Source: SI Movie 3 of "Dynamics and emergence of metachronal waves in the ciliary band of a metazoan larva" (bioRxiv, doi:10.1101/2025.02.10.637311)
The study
The authors hold single trochophore larvae of the marine annelid Platynereis dumerilii (24-34 h after fertilisation) on a glass micropipette and film the prototroch, a ring of multiciliated cells around the body, at high speed. They ask how its cilia are coordinated, using laser removal of cilia, spontaneous arrests and serotonin.

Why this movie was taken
It belongs to the large-scale ablation experiments. In one larva, cilia were removed step by step at different places along the band with a pulsed 355 nm UV laser. The view covers a region about three cell widths wide. Labels such as t7 mark successive time points in the ablation series; by the last, only one small patch of cilia, from one cell, is left in the whole band. Images are greyscale, with no fluorescent marker mentioned. Cilia are about 20 µm long. Scale bar 20 µm; a clock in seconds is printed, and it may restart at each time point (not stated). The file opens with a title card. Frame rate is not given.

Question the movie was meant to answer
Does removing cilia elsewhere in the band affect the beating and coordination of those that remain, and if so, how?

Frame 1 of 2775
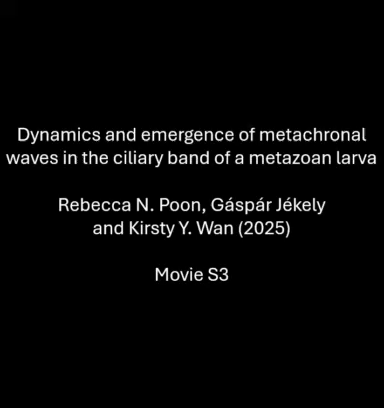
The prototroch is the swimming engine of the *Platynereis* trochophore: a belt of multiciliated cells around the body, each bearing many motile cilia about 20 µm long. In motile cilia generally, axonemal dyneins slide microtubule doublets to bend the shaft, giving a power stroke that pushes water and a recovery stroke that returns the cilium close to the surface. When neighbours beat with a small, steady phase lag, metachronal waves travel along the band. Other work on this larva shows that ciliomotor neurons add control from above: cholinergic input brings the whole band to a halt, and serotonergic input promotes beating.

What sets the phase lag is open. Cilia could couple through the water they move, through steric contact, or through the cells and cortex beneath them, while nerves might only switch beating on and off. Removing cilia elsewhere in the band probes this. If beating and waves persist locally, short-range coupling is probably enough; if frequency or wave order changes, distant cilia matter, though laser injury or altered neural drive could also contribute.

This frame is only the title card, so no larva or cilia are visible, and the beating state before ablation cannot yet be judged.

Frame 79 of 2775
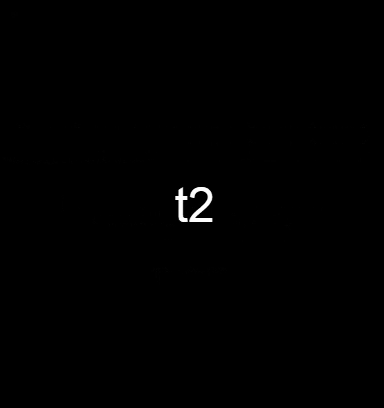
The ciliary band is still out of view, so nothing can yet be said about its beating. The title card has given way to a card reading t2, which marks a stage of the ablation series.

The label affects what can serve as the baseline. No t1 recording appears in the frames available here, so the first cilia we see may belong to a band that has already lost some elsewhere, although the label does not say how much had been cut by t2. The safest comparison will therefore be between this stage and later ones, within the same few cells. Cilia in other animals usually take tens of minutes to hours to regrow, so if the series was quick, losses probably accumulate from stage to stage. A slow series would also leave time for regrowth, recovery from laser injury or a shift in neural drive.

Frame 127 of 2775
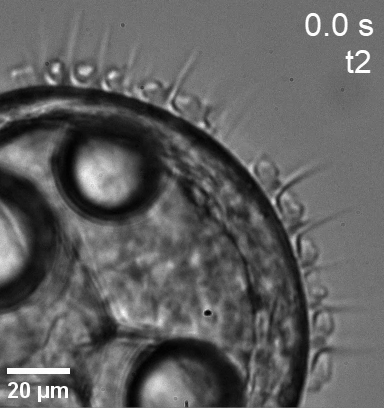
The prototroch cells in view still carry cilia at t2, and these are caught at alternating phases of the stroke, the arrangement expected of a metachronal wave. Straight cilia about 20 µm long stand out from the surface, alternating with compact, looped profiles close to it. The straight ones are probably near the power stroke and the looped ones bent in recovery, although some loops may be cilia bending out of the focal plane. The pattern repeats roughly every 10-14 µm, so neighbouring cilia within a cell seem to be offset in phase. That argues against an arrested band, but one still image cannot show beat frequency or wave direction.

In the middle of the arc, the looped profiles are missing for a short stretch, where only faint straight cilia appear. This could be a border between prototroch cells, cilia out of focus, or earlier removal. The large round inclusions beneath are probably lipid droplets, the larva's maternal energy store.

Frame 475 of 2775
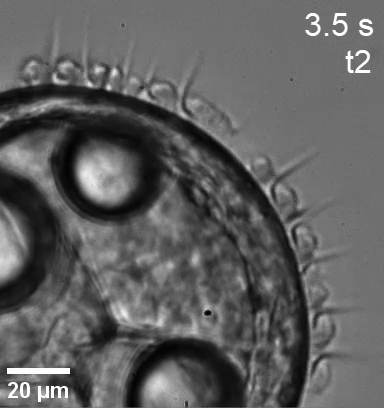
The prototroch cilia beat about ten times a second throughout this t2 recording, with no arrest, and their alternating straight and looped shapes form a moving phase pattern. The strokes have the same handedness as in another larva of this study whose wave can be followed directly, so the wave probably runs from the near side toward the distal end. Images 0.05 s apart, about half a beat, cannot prove this alone.

The gap and two narrower breaks divide the band into four groups, probably single cells, each with its own rate: about 10.8, 9.6, 9.7 and 10.5 Hz in order along the band (9.2, 10.4, 10.3 and 9.5 Hz if the wave runs the other way). The two groups beyond the gap drift past each other by over two cycles in 3.5 s, so neighbouring cells need not stay in step. On the near side, loops crowd to about 5 µm at 1.4 s and again by 3.5 s, close to the break between the two groups whose rates differ most. Phase mismatch would build up there.

The gap stays put while the wave changes, which favours a structural border or missing cilia. Cilia at its near edge bend into it.

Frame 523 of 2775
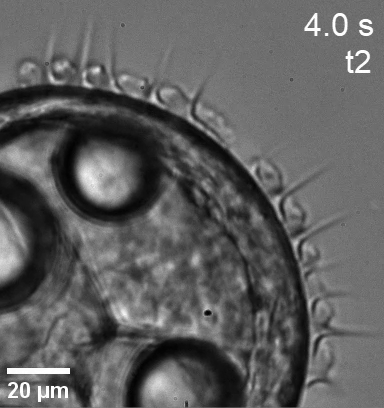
The near-side cilia go through a phase slip within half a second. Recovering cilia were crowded about 5-6 µm apart at 3.5 s; small, irregular profiles persisted for about 0.2 s, then gave way to loops roughly 10-13 µm apart by 4.0 s, and that stretch now holds about one fewer wave.

The slip happens beside the narrow break between two groups beating at different rates, as the earlier crowding at 1.4 s did before it cleared by 1.8 s. The simplest reading is that two cells with unequal rhythms accumulate phase until a cycle is dropped at their border. Coupling across the border is at most too weak to lock them, because they keep drifting apart during the recording; water and contact remain possible routes for any weaker influence.

Such slips occur within t2, so later stages must exceed them before ablation gets the blame. Beyond the gap the patch keeps a steadier wave of about 14 µm. The gap persists, and the elongated recovery loop beside it recurs, so cilia at this edge probably bend into unoccupied space.

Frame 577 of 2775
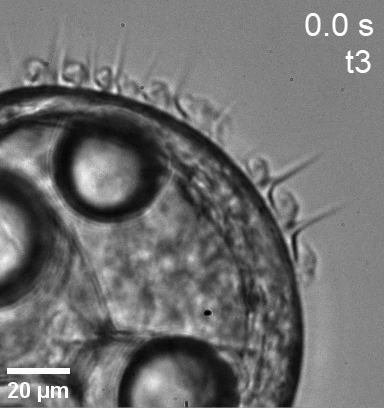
Between t2 and t3 the band lost its cilia along the distal half of the stretch beyond the gap, leaving some 35-40 µm of surface bare. The body outline there stays smooth and in focus, so laser ablation is a better explanation than defocus. The cell bodies look grossly intact, though sublethal damage cannot be excluded.

The survivors between the gap and the new bare edge still alternate straight and looped, with the first loops about 14 µm apart as at t2. Local phase order therefore appears not to need the lost neighbours, although one still cannot show beat frequency or wave travel. The last recovery loop before the bare edge is elongated, like the one beside the original gap, and both lean onto empty surface. This supports the idea that close neighbours normally limit how far a recovering cilium spreads, sterically or through water. On the near side of the gap, loops are 9-14 µm apart, within the t2 fluctuations.

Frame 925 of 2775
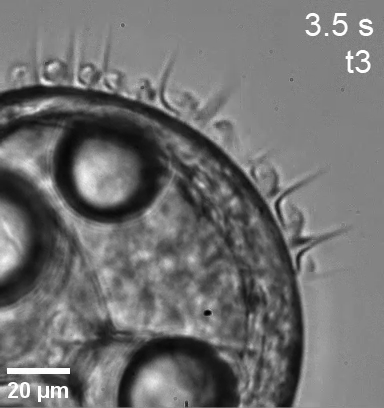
The surviving cilia keep beating through these 3.5 s of t3, so losing the distal group neither arrested them nor broke their order. The patch between the gap and the bare edge holds one rate along its whole length, about 11.2 Hz, against 9.7 Hz at t2 (or 8.8 against 10.3 Hz if the wave runs the other way). Its wave is longer too, about 16-18 µm against 14 µm. Lost neighbours, laser exposure or altered neural drive could each produce this, and one recording cannot choose.

The two sides of the gap are not locked. The near-side cell beside the gap beats at about 10.7 Hz and slips behind the patch by about one and a half cycles in 3.5 s. Its own wave is long, about 18 µm, whereas cilia farther back sit about 11 µm apart. Cells therefore seem to run separate rhythms, with order kept within each.

Edge cilia on both sides still complete varied stroke shapes: near the gap some lie flat on the surface, then give way to a raised hook. The elongated loop I noted at the bare edge is therefore a passing phase, weakening my idea that lost neighbours caused it.

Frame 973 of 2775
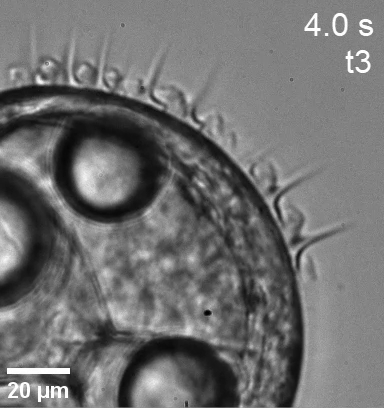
The surviving cilia are still beating as one phase-ordered group at t3. In the patch beyond the gap, straight and looped cilia shift along the surface by about half a wavelength between images 0.05 s apart, yet stay about 15-18 µm apart, so neighbouring cilia within the patch keep their phase lag.

Cilia across the gap look as if they keep time with the patch over this half second, but this is only a slow drift seen briefly: they lose about a quarter of a cycle in 0.5 s, in line with the slip earlier in this recording. Water moved across 9 µm of empty surface is therefore not enough to lock the two cells, though it may still nudge them.

The near-edge cilia pass through flat, tangled and raised shapes, consistent with successive stroke phases. Farther back, loops still crowd to about 8 µm near the border between the two near-side cells, so the wave stays uneven there, as at t2, and ablation need not be the cause.

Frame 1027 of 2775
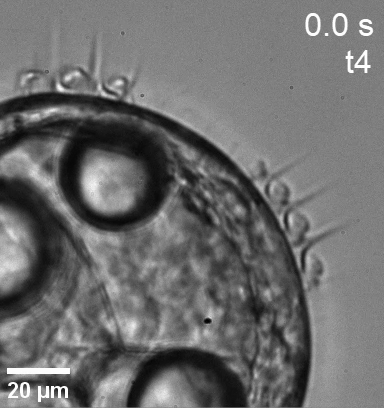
Between t3 and t4 the band lost the near-side cilia next to the original gap, widening it from about 10 to 45 µm and leaving the distal patch bare on both flanks. The surface there stays smooth and sharp, as expected of laser removal, and the cell bodies look grossly intact. The surviving patch spans about 43 µm, possibly one cell's cilia.

Its cilia still alternate straight and looped, so phase order does not appear to need close neighbours on either side. The phase lag has changed, however: about four loops, 9-15 µm apart, occupy roughly the stretch that held two or three at t3, when spacing was 14-18 µm. Loss of flow from the removed cilia could shorten the wavelength, but similar spacings occurred at t2, so this may be ordinary fluctuation. It does show that the wide t3 spacing is not a fixed property of the patch.

Across the widened gap, loops sit about 13 µm apart. This opening frame cannot yet test beating or whether the two groups keep time.

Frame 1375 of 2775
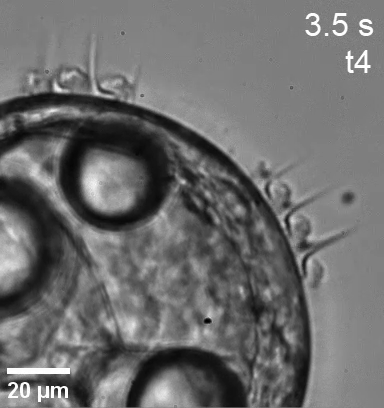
The isolated patch keeps beating with an orderly phase pattern, so the cilia within about one cell can sustain a local wave without immediate neighbours. Over 3.5 s it holds a steady rate of about 10.9 Hz (9.1 Hz if the wave runs the other way), close to that at t3, with loops about 13 µm apart and no arrest or lasting disorder.

The shorter spacing therefore persists through this recording, making it less like the momentary fluctuation I suggested. It resembles t2, however, so it need not be a progressive effect of ablation; the wider t3 spacing may have been a temporary state.

Across the bare stretch the near-side cilia also beat steadily, at about 10.3 Hz, and drift about two cycles behind the patch in 3.5 s, so the two groups are independent. Their loops sit about 12-15 µm apart, wider than the 11 µm of t3, the 7-8 µm crowding does not recur, and one rate now holds along the group. Removing the neighbouring cell may have ended a phase conflict at their shared border, though this is a guess. Cilia at the new edge still pass between flattened, looped and raised shapes.

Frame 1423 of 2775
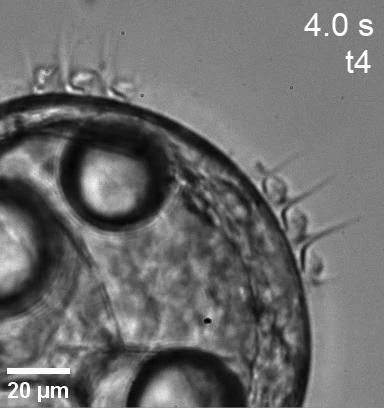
The isolated patch keeps beating as one ordered wave to the end of the visible t4 recording, with no arrest or phase slip over this half second. Its straight and looped cilia shift along the surface by part of a wavelength, but the order survives, as expected if coupling within one cell's cilia is enough to hold phase.

The wave is slightly compressed toward the widened gap, with loops about 10-13 µm apart, and longer toward the distal bare edge, about 13-15 µm. All parts of the patch beat at the same rate, so a gradient of unlocked intrinsic rates is not the reason; a gradual change in coupling or cilium shape along the cell could be, but both are guesses.

Across the 43 µm gap, timing is not shared. Those cilia slip by about half a cycle against the patch in this half second, continuing the drift seen since the start of t4, so near-matches in stroke shape are chance meetings of two separate rhythms.

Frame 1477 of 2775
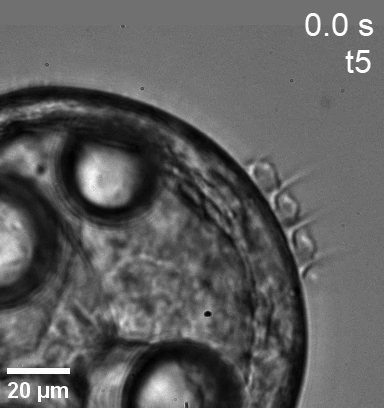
Between t4 and t5 the band lost the last near-side cilia in view, so one cell-sized patch, about 40 µm long, now stands with bare surface on both sides. The cleared body outline stays sharp and intact, with at most a faint low fringe that could be ciliary stubs, so laser removal again fits best. The larva's small shift and slightly changed focus are too little to hide a whole row of 20 µm cilia.

The survivors keep their phase order: four loops, the last only partial, alternate with straight cilia about 10-13 µm apart, much as at t2 and t4. Cilia across the gap were therefore probably not needed to set this wavelength, and coupling within the patch may be enough. The distal loops do not look more widely spaced at this instant, but one image cannot tell whether the gradient seen at t4 has gone. This opening still cannot show whether beating continues or its frequency has changed, and cilia may remain elsewhere in the band.

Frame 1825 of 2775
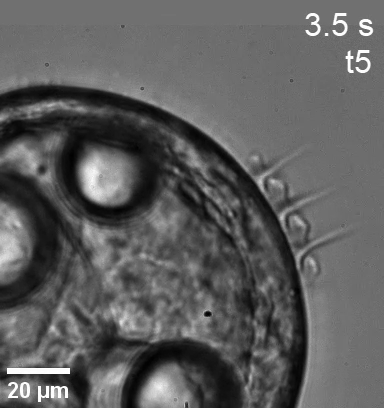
The single remaining patch keeps beating as one coordinated unit, with no arrest or phase slip. It holds about 9.6 Hz throughout (10.4 Hz if the wave runs the other way), a rate within 0.2 Hz of its t2 value although every other cilium in view has gone. Its loops and straight cilia keep their alternating order in waves about 13-14 µm long, again as at t2. Cilia across the gap are therefore not needed to keep beating going, to set the rate or to hold this phase lag. Coupling among the cilia of about one cell is probably enough, whether through water, contact or the cell cortex.

The rate fell by about 1.2 Hz since t4, or rose by as much if the wave direction is reversed. With the t3 change in the opposite sense, this looks more like drifting drive to the cilia than a progressive effect of ablation.

Averaged over the recording, the wave is still somewhat shorter toward the gap side than distally, so the gradient seen at t4 persists. Both flanks stay bare, so no visible regrowth or incoming wave explains the order. Cilia outside this view could still influence it.

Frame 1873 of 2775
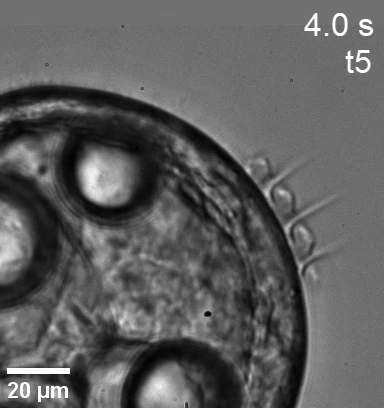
The isolated patch carries its wave as a single moving phase pattern through to the end of this t5 recording, with no arrest, phase slip or gain of cilia on the bare flanks. Its loops and straight cilia shift together by up to about half a wavelength, staying roughly 11-14 µm apart. As a recovery loop appears at the near edge, the loop at the distal edge shrinks to a fragment, and the reverse follows, so the patch keeps about three waves. Edge cilia therefore join the full stroke cycle even with no neighbour to feed them a wave, and coupling within the patch is probably enough to set the lag.

The near-edge loop widens briefly at 3.6 s and is faint by 4.0 s, so any extra freedom at a bare edge is intermittent.

The beat stays close to 9.6 Hz to the end, so images 0.05 s apart catch the patch near two opposite phases in turn. Its strokes have the same handedness as at t2, so the wave probably still runs toward the distal edge.

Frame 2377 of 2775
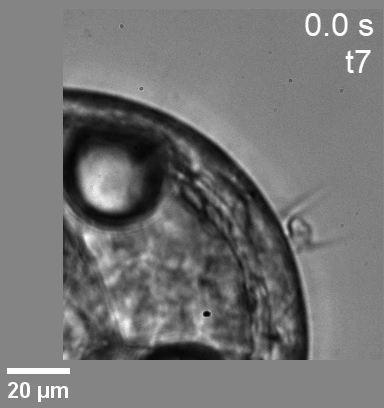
The band lost cilia in two steps between t5 and t7, first from one end of the isolated patch and then from the other, cutting it from about 42 to 16 µm, only part of one cell's cilia. By t6 about 16 µm of cilia next to the old gap had gone, leaving 26 µm. Those survivors beat throughout the 4 s of t6 at about 10.5 Hz (9.5 Hz if the wave runs the other way), with loops about 13 µm apart and no arrest. By t7 a further 9 µm had gone from the distal end. The newly bare outline stays smooth, so laser removal again fits best.

In this first t7 image, the survivors show one recovery loop between two groups of straight cilia about 12 µm apart, roughly one wavelength. A similar phase lag thus appears to persist with very few neighbours, whichever side they are taken from, favouring coupling within the cell or between adjacent cilia. If t7 is the last stage, the background says no cilia remain elsewhere, which removes my caveat about cilia outside the view.

The straight cilia look fainter and slightly splayed, perhaps because fewer overlap or focus has shifted.

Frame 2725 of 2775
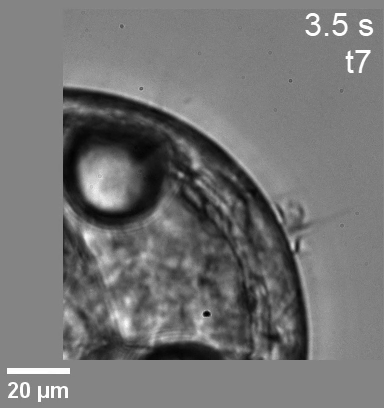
The last patch of cilia is still beating, at about 11 Hz (9 Hz if the wave runs the other way), and it still passes through the stroke in phase order. Over 3.5 s its surface profiles switch, often from one image to the next 0.05 s later, between one recovery loop flanked by two straight groups, a loop with a straight group and a low hook at the far edge, and a straight group standing between two loops. These are the successive phases of a wave crossing the patch. Neighbouring loops or hooks are about 10-13 µm apart, close to t5, so the phase lag survives on 16 µm of surface, with room for little more than one wave.

The rate lies within the range this cell showed at earlier stages, so there is no sign that beating slows or speeds steadily as the band is stripped. If t7 is the last stage, cilia elsewhere are not needed for beating, rate or local order. Coupling within one cell is probably enough, through water, contact or the cortex, while nerves could still supply the general drive to beat. The strokes have the same handedness as before, so the wave probably keeps its direction, toward the distal side.

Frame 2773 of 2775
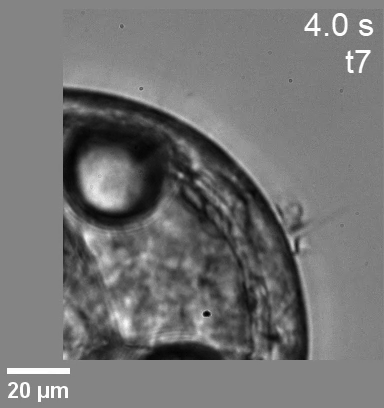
The last patch keeps beating to the end of the movie, and its cilia still hold different phases from one neighbour to the next. Within half a second, the hook at the far edge gives way to a full recovery loop (3.6 s), a fainter loop stands at the near edge with straight cilia between the two (3.6-3.8 s), and then one loop lies between two straight groups (3.8-3.9 s). By 4.0 s the starting arrangement has nearly returned. Edge cilia therefore still reach both straight and recovery shapes, and repeated profiles stay about 10-13 µm apart.

Across the series, removing other cilia neither stopped this patch nor abolished its local phase lag, and its rate stayed near 10 Hz without a steady trend. If t7 is the last stage, a small group on one cell can generate both rhythm and wave, probably through an intrinsic ciliary rhythm and short-range coupling, whether by water, contact or cortex. Neighbouring cells already drifted in phase when more of the band was present, so this independence was not created by the last cuts. One larva, with no record before t2, cannot show whether cells in an untouched band lock more strongly.

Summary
The prototroch drives swimming with multiciliated cells whose cilia, about 20 µm long, alternate power and recovery strokes. Neighbours keep a small phase lag, so straight cilia near the power stroke alternate with looped ones probably in recovery.

At t2 (0.0-4.0 s) four groups, probably single cells, beat side by side at 9.6-10.8 Hz, parted by a gap of about 9 µm and two narrower breaks. Several drift past one another, and waves slip at the near-side border, as near 3.5-4.0 s. One patch of about 42 µm stays through most of the series: its distal neighbour is gone by t3, one near-side cell by t4, all other cilia in view by t5. It is cut to about 26 µm at t6 and 16 µm at t7. Its rate goes 9.7, 11.2, 10.9, 9.6, 10.5 and 11.0 Hz, and its wave is about 13-14 µm long except for 17 µm at t3; repeats at t7 are 10-13 µm apart.

No arrest or visible regrowth appeared. Short-range coupling within one cell is probably enough for local order.

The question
Largely answered for this patch. Removing other cilia did not stop it, abolish its phase order or change its rate in any steady direction. It alternates straight and looped cilia at t2 (frame 523), with both flanks bare at t4 (frame 1027), alone in view at t5 (frame 1825), at t6 (frame 2036) and as a remnant at t7 (frame 2773). Cells separated by a gap or break drift by up to two or three cycles in 4 s (t2, t3, t4), so long-range locking was already weak or absent.

Rates assume the wave runs toward the distal end, as stroke handedness suggests by comparison with another larva of the study; the reverse direction would give 8.8-10.4 Hz and the same conclusion. The uncut t1 baseline is absent, and this is one larva. Water, contact and cortical coupling are not separated.

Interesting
1. Near-side loops at t2 crowd to about 5 µm at 1.4 and 3.5 s, then a wave is lost. The slips sit beside the border of two groups differing by about 1.2 Hz, so dropped cycles between unequal cells are likely. Fairly sure. Full-rate kymographs with labelled cell membranes would test it.

2. The patch changed rate by about 1.5 Hz and lengthened its wave at t3, and both later returned. Drifting neural or serotonergic drive, laser exposure or lost neighbours could explain it. Low confidence. Long recordings of uncut and sham-irradiated larvae, with calcium imaging, would separate these.

3. The farthest near-side cell had waves about 11 µm long at t3 and 12-15 µm at t4, once its neighbour was stripped. A beating neighbour may compress the wave at a border, although cells do not lock. Low confidence. Repeated removal of one neighbour, or raised fluid viscosity, would test coupling through water.

